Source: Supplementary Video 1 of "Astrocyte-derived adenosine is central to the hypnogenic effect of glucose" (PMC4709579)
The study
The authors use acute brain slices from 14–21-day-old male C57Bl6J mice to ask how the ventrolateral preoptic nucleus (VLPO), a region that triggers slow-wave sleep, responds to extracellular glucose. They use vessel diameter as a readout of local network activity.

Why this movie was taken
It is an example recording of one blood vessel (an intraparenchymal arteriole) in the VLPO of a 300 µm coronal slice at 32 °C. It is label-free infrared videomicroscopy with Dodt gradient contrast, in a single greyscale panel; there is no fluorescent marker. Slice vessels lack flow and pressure, so the thromboxane A2 receptor agonist U46619 (10 nM) is added to give tone and then kept on; the label 'U46619' in the frames refers to it. Perfusion is switched from 1 to 5 mM glucose for 20 min, then back to 1 mM. One image every 15 s (about 70 min if all 281 frames are consecutive). Image drift was corrected in these recordings. No scale bar is seen in the frames supplied; selected vessels had 10–20 µm lumens.

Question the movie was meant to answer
Does the diameter of a VLPO arteriole change when extracellular glucose is changed, and if so how and when?

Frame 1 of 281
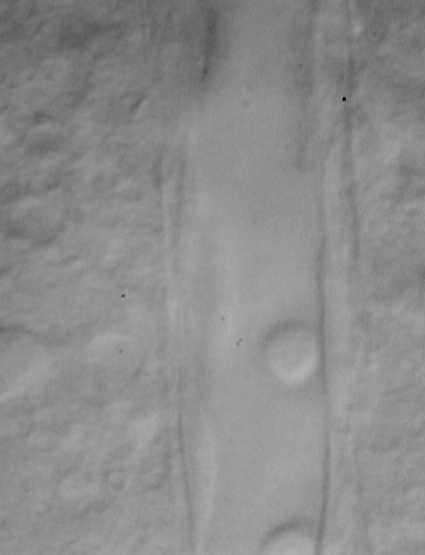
An arteriole running through the VLPO lies along its length in the slice, its contractile wall enclosing a wide lumen and surrounded by neuropil and rounded outlines that are probably cell bodies. Paired edges along each side mark the wall, where endothelium lines the lumen and a thin smooth-muscle layer wraps around it; Dodt contrast shows these borders but cannot separate the cell types. Two round bodies in the lumen are probably blood cells left behind when flow stopped. If they are red cells, about 6 µm across, the lumen would be roughly 15 µm, within the selected range.

In the living brain, pressure keeps arteriolar muscle partly contracted, and neurons, astrocytes and endothelium adjust that tone to match blood supply to local activity. Here pressure is absent, so U46619 must supply tone through thromboxane receptors, which raise calcium and calcium sensitivity in smooth muscle. Only then can a glucose-driven signal relax the vessel measurably. Sleep-promoting VLPO neurons are known to be glucose-excited in other work, making them a plausible source of such a signal.

The vessel now appears relaxed: its walls are fairly straight, the lumen is open, and no U46619 label is shown, so this is probably the baseline before preconstriction, presumably in 1 mM glucose.

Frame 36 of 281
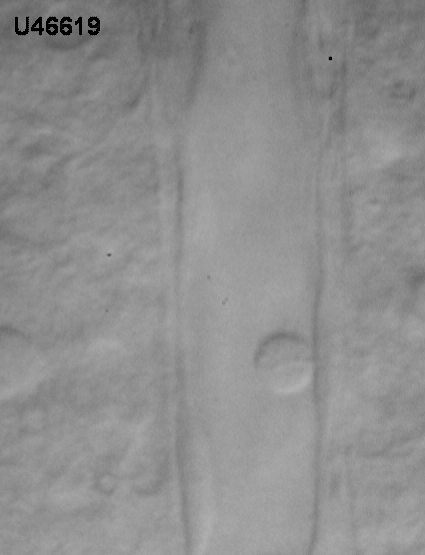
The arteriole's smooth muscle has not yet gained measurable tone. The U46619 label appears at 5 min, so by now the vessel has had a little under 4 min of drug. Its lumen is only about 2% narrower than at the start. That small loss came in the first few minutes, before the label. A dip of a few percent around the label had already recovered. The walls remain nearly parallel, with no local pinching.

A delay is plausible: the agonist must replace the bath solution and diffuse through neuropil to the muscle. In arteries generally, thromboxane receptors act through calcium entry and release, and through RhoA/Rho-kinase, which slows myosin dephosphorylation and sustains contraction.

The second blood cell slides back and forth across the edge of the view. It left, came back around the time of the label and left again within about half a minute, while the lumen was still wide. Slight fluid or tissue movement probably carries it; constriction did not squeeze it out.

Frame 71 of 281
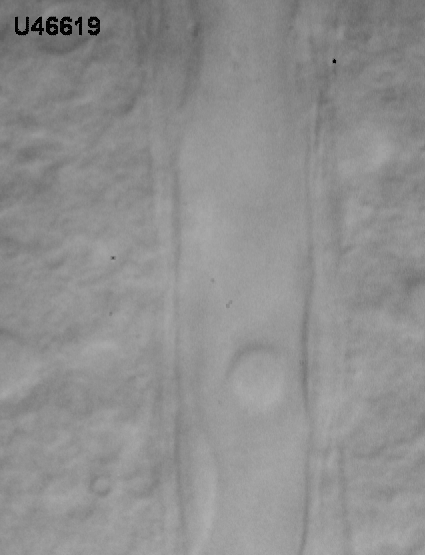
The arteriole's smooth muscle has contracted. About 5 min after the U46619 label appeared the lumen began to narrow, and within roughly 2 min it had lost about 11% of its width. This quick step, not a gradual slide, is when the drug took effect. The vessel then stayed constricted. By now, about 12.5 min after the label, it has widened slightly and is about 8% narrower than in the previous frame. Both walls moved inward during the step; one has since eased back, leaving most of the net displacement in the other.

The narrowing is similar beside the blood cell and in the segments on either side, as expected of an agonist reaching the whole vessel through the bath. Focus jumps briefly during the step, but the narrower width persists when focus returns. The onset after several minutes and the sustained tone fit thromboxane-receptor signalling, although the movie cannot show the pathway.

The retained cell now lies free in the lumen, so the wall is not squeezing it. The second cell repeatedly returned and left, which supports passive movement. No glucose label is visible, so this is presumably still the 1 mM preconstriction phase.

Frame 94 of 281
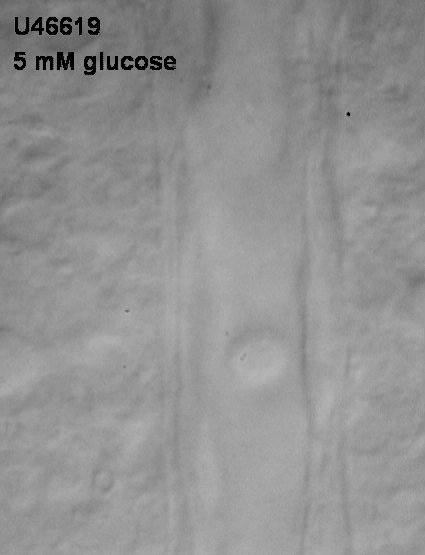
The arteriole constricts a little further around the glucose switch and then returns to its U46619 plateau; it has not dilated in response to glucose. The lumen held nearly steady until just before the switch. The 5 mM glucose label appeared at about 20 min, so the solution has now been on for about 3.5 min.

Roughly 1 to 2 min after the label the lumen was about 5–6% narrower than on the plateau, and slightly more so in the far segment. It has since recovered beside the blood cell, though less fully farther along. Both lines of one wall moved inward together while focus was still stable, so this was a real displacement. The neuropil on both sides shifted in the same direction, so the solution change may have nudged the slice; a brief gain of muscle tone is the alternative.

A lag before any dilation would be expected for an indirect response. Glucose must reach and enter cells, and neurons or astrocytes must metabolise it. Glucose excites subsets of sleep-promoting VLPO neurons, probably by closing K-ATP channels [PMC13195008]. A dilator released by active neurons or glia would then have to relax the muscle; none of these steps is visible here.

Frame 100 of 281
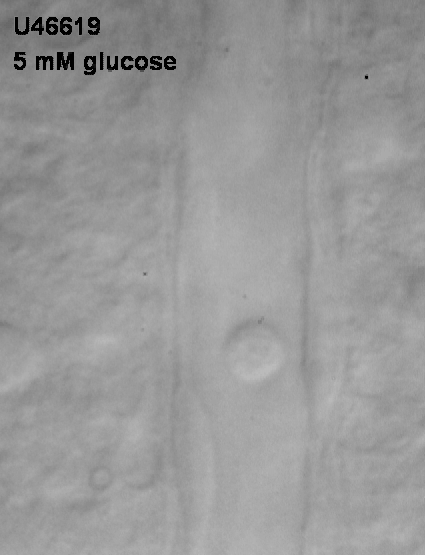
The arteriole is holding its U46619 tone, with no dilation I can separate from focus error about 4 to 5 min after the 5 mM glucose label appeared. Beside the retained blood cell, the wall-to-wall distance stays within about 2–3% over these 90 s. The walls look briefly broader and blurred midway, but they return to nearly the same positions as focus recovers, so the muscle did not contract and relax. The outer wall layers and the rounded body in the neighbouring neuropil also change with focus, so they do not show swelling.

The blood cell stays near mid-lumen while its outline shifts between oval and round. It is probably turning passively in still fluid, and there is clear space on both sides of it.

If glucose acts through neurons or glia, either too little dilator has reached the muscle so far or thromboxane-driven contraction still outweighs it. The steady diameter cannot tell these apart, and glucose-sensing cells may already be responding unseen.

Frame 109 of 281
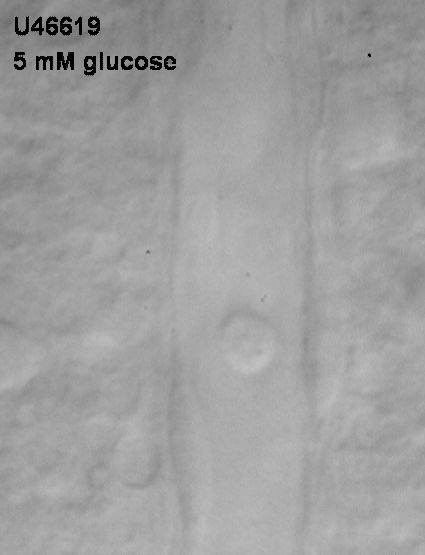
The arteriole is still holding its U46619 tone about 6.5 to 7.5 min after the 5 mM glucose label appeared, with no clear dilation yet. Beside the retained blood cell, the lumen stays nearly constant over these two minutes and ends at most about 2% wider. That hint appears only in the last frame and is not matched farther along the vessel, where the wall edges come and go with focus, so I would not call it the start of relaxation.

The blood cell drifts slightly away from its nearer wall toward mid-lumen. Since both walls stay put, it is probably moving passively in still fluid.

Glucose exposure has now lasted roughly a third of its planned 20 min. If local cells are sensing it, any dilator they release is still too weak to offset thromboxane-driven contraction visibly. The lack of a rapid change argues against a strong, immediate effect of glucose on the smooth muscle, but does not exclude a slower response through neurons or glia.

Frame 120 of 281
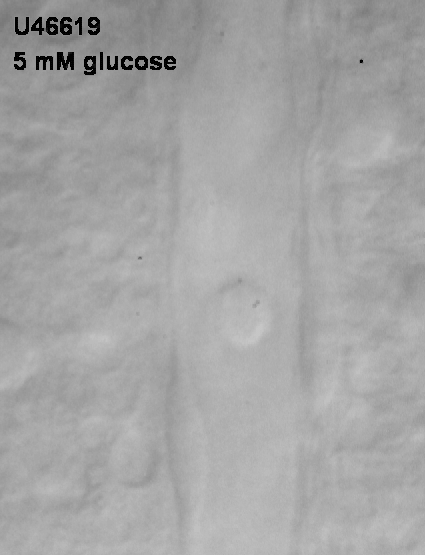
The arteriole's smooth muscle is holding its tone, with at most a slight loosening, about 10 min after the 5 mM glucose label appeared and halfway through the planned exposure. Over these minutes the wall-to-wall distance beside the blood cell is flat within about 2–3%, and the far segment does not change. The slight widening hinted at in the last note has neither grown nor reversed: the lumen remains about 3% wider than at frame 100 and about 5% wider than on the plateau just before the switch. A focus change lies between those times, so I would not yet call this relaxation. The extra wall line that appears briefly on one side, about 30 s before the end, comes with refocusing and is not a wall movement.

The retained blood cell creeps about half its diameter along the lumen while the neighbouring tissue stays put. Slight fluid movement probably carries it; a diameter change beyond the field could also displace fluid, but nothing here shows that.

Any glucose-driven dilator signal is still too weak, or too slow to build up, to overcome thromboxane-driven contraction clearly. This vessel may also be a weak responder.

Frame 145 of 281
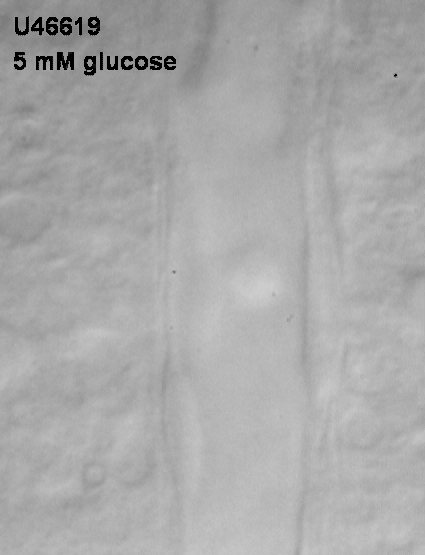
The arteriole is probably starting to relax, about 16 min after the 5 mM glucose label appeared. Its lumen beside the blood cell is only about 3% wider than in the previous frame, but the gain is gradual and continues an earlier drift, so the vessel is now about 8% wider than on the plateau just before the switch. One wall moves outward while the opposite wall stays still. The far segment, beside the small ring-shaped body, has not widened. Refocusing blurs the blood cell and doubles the wall line, so a single frame would not be convincing; the steady direction over several minutes is the better evidence. I would call this a candidate slow dilation, which needs to persist.

If real, its slow build-up fits a dilator accumulating from glucose-sensing neurons or astrocytes until it begins to offset thromboxane-driven contraction; adenosine from active cells is one candidate. Fading agonist tone is an alternative. The blood cell moves farther along the lumen, which open space still allows passively.

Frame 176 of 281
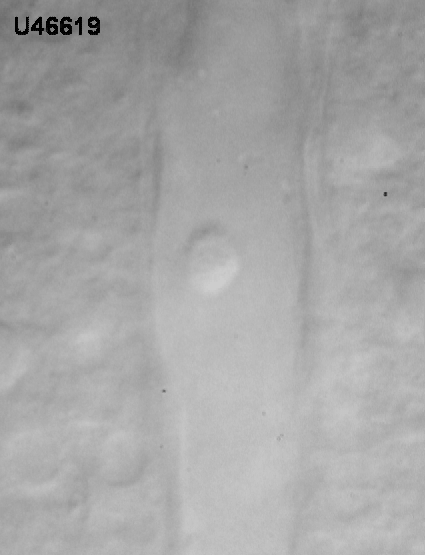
The arteriole is now dilating, which confirms the candidate relaxation in the last note: its smooth muscle is losing tone. Beside the blood cell the lumen is about 13% wider than in the previous frame. About 4% had been gained while the 5 mM glucose label was still on and about 6% by 2 min after it went off; the rest came quickly in the last minute. That last step coincides with a focus change, but the earlier gain does not depend on it. Most of the movement is in the wall that moved earlier, and the neuropil next to it is pushed outward too. The far segment widens less, by about 5%, so relaxation extends along the vessel but unevenly.

The 5 mM label disappeared at 40 min, just under 4 min ago, yet widening continued. Bath exchange and washout from tissue take time, and a dilator from glucose-sensing neurons or astrocytes, perhaps adenosine, could outlast the stimulus. U46619 is still labelled, so its removal is not the cause, but fading responsiveness to it remains possible. Renewed constriction in 1 mM glucose would favour a glucose effect.

The retained blood cell drifts toward the outward-moving wall, probably passively.

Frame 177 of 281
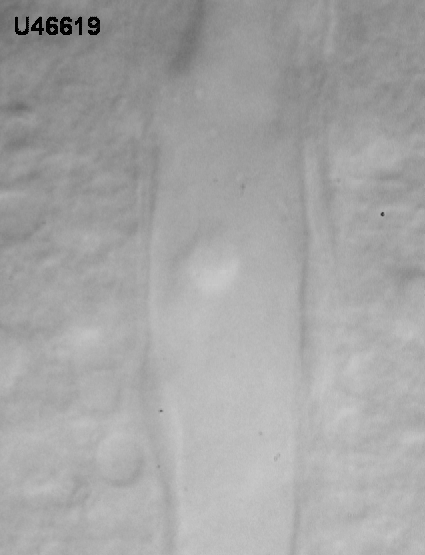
The arteriole stays dilated, with no new step in vessel tone that I can separate from refocusing. Only 15 s have passed, and the lumen beside the blood cell is at most about 2% wider. Both walls and the neighbouring cell body change appearance together as the focal plane shifts, so the second line now seen along one wall is probably another layer of the wall coming into view, not muscle moving.

The width gained earlier survives this change of focus, which supports real loss of smooth-muscle tone. The far segment also keeps its smaller widening, and its edges are now clearer.

The blood cell blurs but hardly moves relative to the tissue, so there is no sign of flow. About 4 min after the 5 mM label disappeared, the muscle has not visibly reconstricted. Lingering glucose or dilator could explain this, as could fading agonist tone; one interval this short cannot decide between them.

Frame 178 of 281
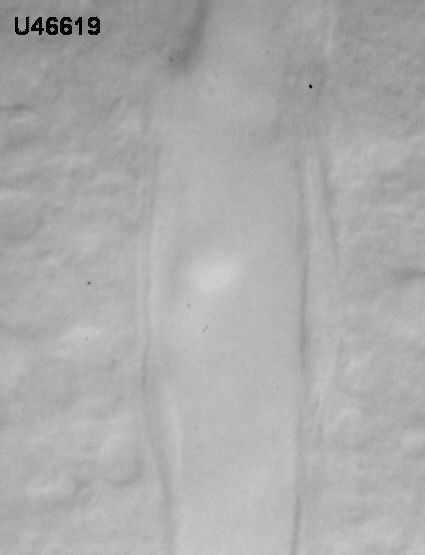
The arteriole keeps its dilated diameter over these 15 s, with no measurable change in smooth-muscle tone. Beside the blood cell, the wall-to-wall distance agrees with the previous frame to within about 1–2%. In the far segment, the wall opposite the neighbouring cell body is sharper but has not moved, so the smaller relaxation there is also unchanged. A faint line now visible just outside that wall is probably its outer layer or adjoining tissue coming into focus, not the vessel swelling.

The blood cell has hardly moved, so the lumen fluid is essentially still.

Just over 4 min after the 5 mM glucose label disappeared, the muscle has not begun to regain visible tone, even though U46619 is still labelled. That fits a dilator signal that clears slowly, but fading agonist tone would look the same. Only a longer view in 1 mM glucose can separate them.

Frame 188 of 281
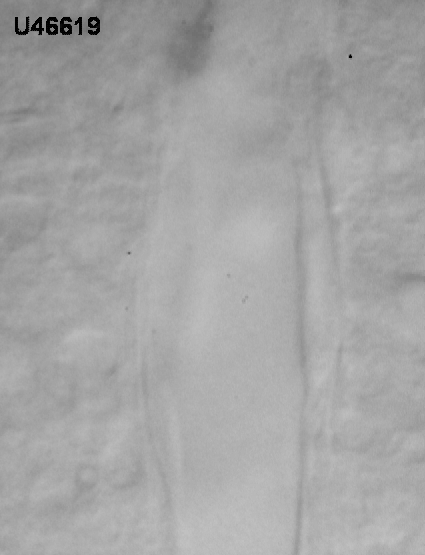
The arteriole stays dilated nearly 7 min after the 5 mM glucose label disappeared, with no sign that its smooth muscle is regaining tone. Over these 2.5 min the wall-to-wall distance near the blood cell rises by at most about 2% and levels off, and the far segment holds its smaller gain. The lumen is now about 25% wider than on the plateau just before the glucose switch. It is even about 11% wider than before U46619 acted, so either the muscle had some tone of its own at the start or part of the excess reflects a different focal level. Directly beside the blood cell one wall fades and a fainter outer line appears, so I would not read further widening there.

The blood cell becomes a faint patch and drifts toward the steadier wall. It is probably sinking or turning out of the focal plane in nearly still fluid.

With U46619 still labelled, the muscle is either held relaxed or has become less responsive to the agonist. Relaxing past the starting width is more than simple loss of agonist tone would explain, and favours an active dilator, perhaps one clearing slowly. The longer the dilation outlasts the glucose label without reversing, the harder it is to dismiss fading tone.

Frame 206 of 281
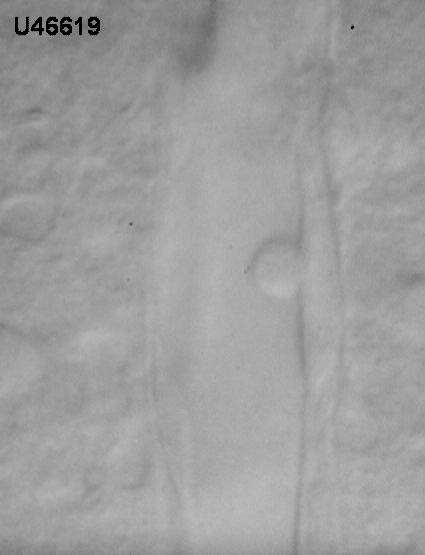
The arteriole is beginning to regain tone, about 11 min after the 5 mM glucose label disappeared. Its lumen held its dilated width for roughly the first 2 min of this interval, then became about 5% narrower over the last 2 min. The wall that moved outward during the dilation now lies farther inward, its inner and outer lines shifted together, while the opposite wall stays still. The far segment has narrowed much less. Neighbouring cell bodies have changed focus and the adjacent neuropil has shifted the same way as the wall, which could be tissue following the vessel or a movement of the slice, so this reconstriction needs to persist.

If real, it fits a glucose-dependent dilator waning in 1 mM glucose and letting ongoing thromboxane-receptor signalling contract the muscle again. It would weaken fading agonist tone as the explanation.

The blood cell returns to focus against the steadier wall and creeps along it, showing that it had only left the focal plane. Open lumen on its other side means it is not being squeezed.

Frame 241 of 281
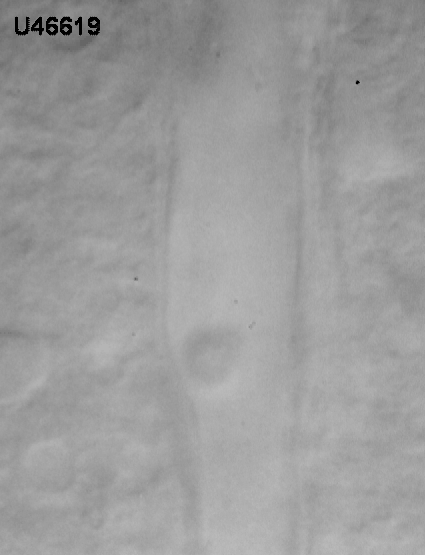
The arteriole is regaining tone, which confirms the reconstriction suggested last time: its smooth muscle has contracted further in 1 mM glucose. The lumen narrows by roughly 13%, steadily between about 11 and 18 min after the 5 mM glucose label disappeared, and then stays level. The wall that dilated does most of the moving and the opposite wall comes in slightly. Nearby neuropil follows the mobile wall but by only about half as much, so tissue drift alone is an unlikely explanation. The far segment narrows by a similar fraction.

Together with the earlier narrowing, this cancels most of the dilation: the lumen is back within a few percent of its width just before the glucose switch. Lasting loss of U46619 responsiveness is therefore an unlikely cause. A glucose-dependent dilator, perhaps adenosine, probably waned and left thromboxane-receptor contraction unopposed, but spontaneous tone changes cannot be excluded in one vessel.

The blood cell leaves the steadier wall and crosses the open lumen, probably passively.

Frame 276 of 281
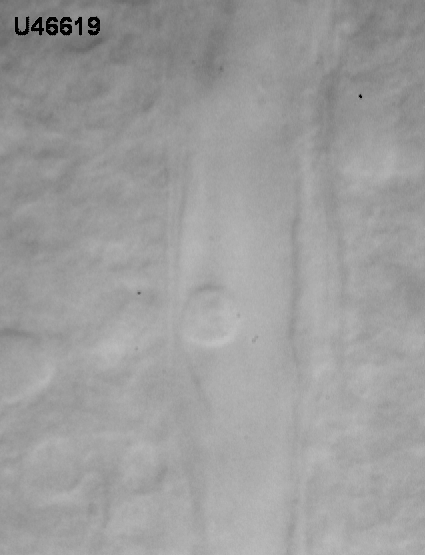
The arteriole first holds the tone it regained and then constricts further. From 20 min to about 26 min after the 5 mM glucose label disappeared, the lumen varies by only a few percent. Over the last 2.5 min it narrows by about 12% beside the blood cell and by almost as much in the far segment. It ends about 7% narrower than on the plateau before the glucose switch. Both lines of the more mobile wall move inward together, the neuropil beside it follows, and the opposite wall comes in slightly. Focus shifts at the same time, so the exact size is uncertain, but a doubled wall line alone would not move all of these.

The dilation has not returned, so the vessel is under thromboxane-receptor contraction in 1 mM glucose. The new step has no solution change to explain it. Tone may still be building: in mouse cortical slices lower doses of U46619 made arterioles constrict continuously [PMC3410924]. Spontaneous contraction is another possibility. The full sequence, a slow dilation that outlasted the 5 mM label and then reversed, suggests a slow, reversible dilator signal, probably from glucose-sensing neurons or astrocytes, but one vessel cannot identify it or exclude direct vascular sensing.

The blood cell creeps about two-thirds of its diameter along the lumen, mostly early on, and settles beside the mobile wall with open lumen on its other side.

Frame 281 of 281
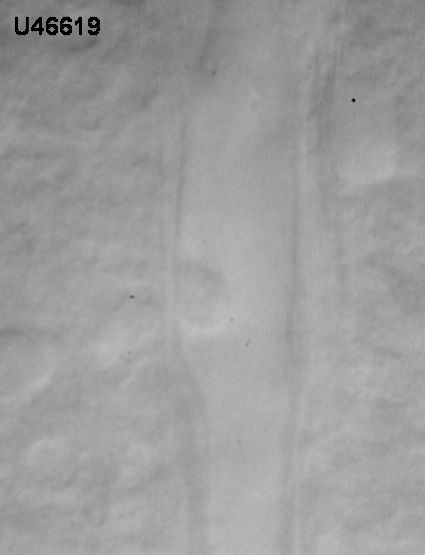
The arteriole ends the recording at its narrowest, with no change in smooth-muscle contraction that I can separate from refocusing over these 75 s. Beside the blood cell the lumen stays within about 1–2%, so the further contraction of the last note persists as the focal plane changes, which makes it more likely to be real. Just past the blood cell, the wall's shoulder looks darker and fuller, but this comes and goes with focus.

The blood cell shifts about a quarter of its diameter along the mobile wall and fades from the focal plane, probably drifting passively.

Thirty minutes after the 5 mM glucose label disappeared, U46619 still sustains constriction. In this vessel, dilation built up slowly in 5 mM glucose, peaked after it and reversed in 1 mM. That pattern fits a slow, reversible dilator released by glucose-sensing neurons or astrocytes, though the source and signal remain inferred. At its peak the lumen was about 25% wider than just before the switch, several times larger than the focus error. Even so, the late unprompted constriction shows that tone can shift by around 10% with no change of glucose, so replicate vessels or constant-glucose controls are needed.

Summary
A slice arteriole has no pressure, so its smooth muscle needs U46619 to build tone; dilator signals from nearby neurons, astrocytes or endothelium can then relax it. Here the vessel began open. U46619 was labelled at 5 min, and about 5 min later the lumen narrowed by roughly 11% within 2 min and stayed constricted. The 5 mM glucose label was on from 20 to 40 min. A brief further constriction of about 5% came just after the switch, and then the lumen widened very slowly. By 31–32 min it was clearly above its pre-glucose plateau, by 40 min about 12% above it, and from 45 to 49 min about 25% above it, wider even than at the start. The muscle then contracted again, mostly by 58 min, to within a few percent of the plateau. A further step of about 12% came at 66–69 min with no solution change. The slow, reversible course fits a dilator released by glucose-sensing cells, which is inferred, not seen.

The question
Yes, for this vessel. The arteriole dilated slowly in 5 mM glucose, detectably from about 11–12 min after the switch, peaked 5–9 min after the return to 1 mM, and reconstricted about 9–18 min after that return. Frame 100 shows held tone in 5 mM, frames 145 and 176 the widening, frame 188 the peak, and frames 206 and 241 the recovery. Reversal while U46619 stayed on argues against simple loss of agonist response. The cause remains uncertain, because this is one vessel, focal level changes during the recording, and no constant-glucose control is shown. The source of the signal cannot be seen.

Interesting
1. Dilation lagged the glucose switch and outlasted it. A slowly accumulating mediator, such as adenosine, could do this, as could slow glucose exchange in tissue. I am fairly sure of the timing, not of the cause. Test: track bath exchange with a dye, record VLPO firing alongside diameter, and block adenosine receptors or spiking.

2. The lumen ended about 10% narrower than in early 5 mM glucose (frames 100 and 281), through a late step in 1 mM (frames 266 to 276). U46619 tone may still have been building, since lower doses constrict cortical slice arterioles continuously [PMC3410924], or the muscle contracted spontaneously. Confidence is moderate, because focus shifted during the step. Test: run time-matched vessels in constant 1 mM glucose with U46619.

3. During dilation one wall did most of the moving, a small ring-shaped body beside it shifted outward less than the wall did (frames 100 and 188), and the segment beside that body widened less than the rest. Uneven muscle, or tissue stiffer on one side, could explain this. Confidence is low, because drift correction can change which wall appears fixed. Test: take focal stacks with labelled smooth muscle and track both walls against tissue landmarks.

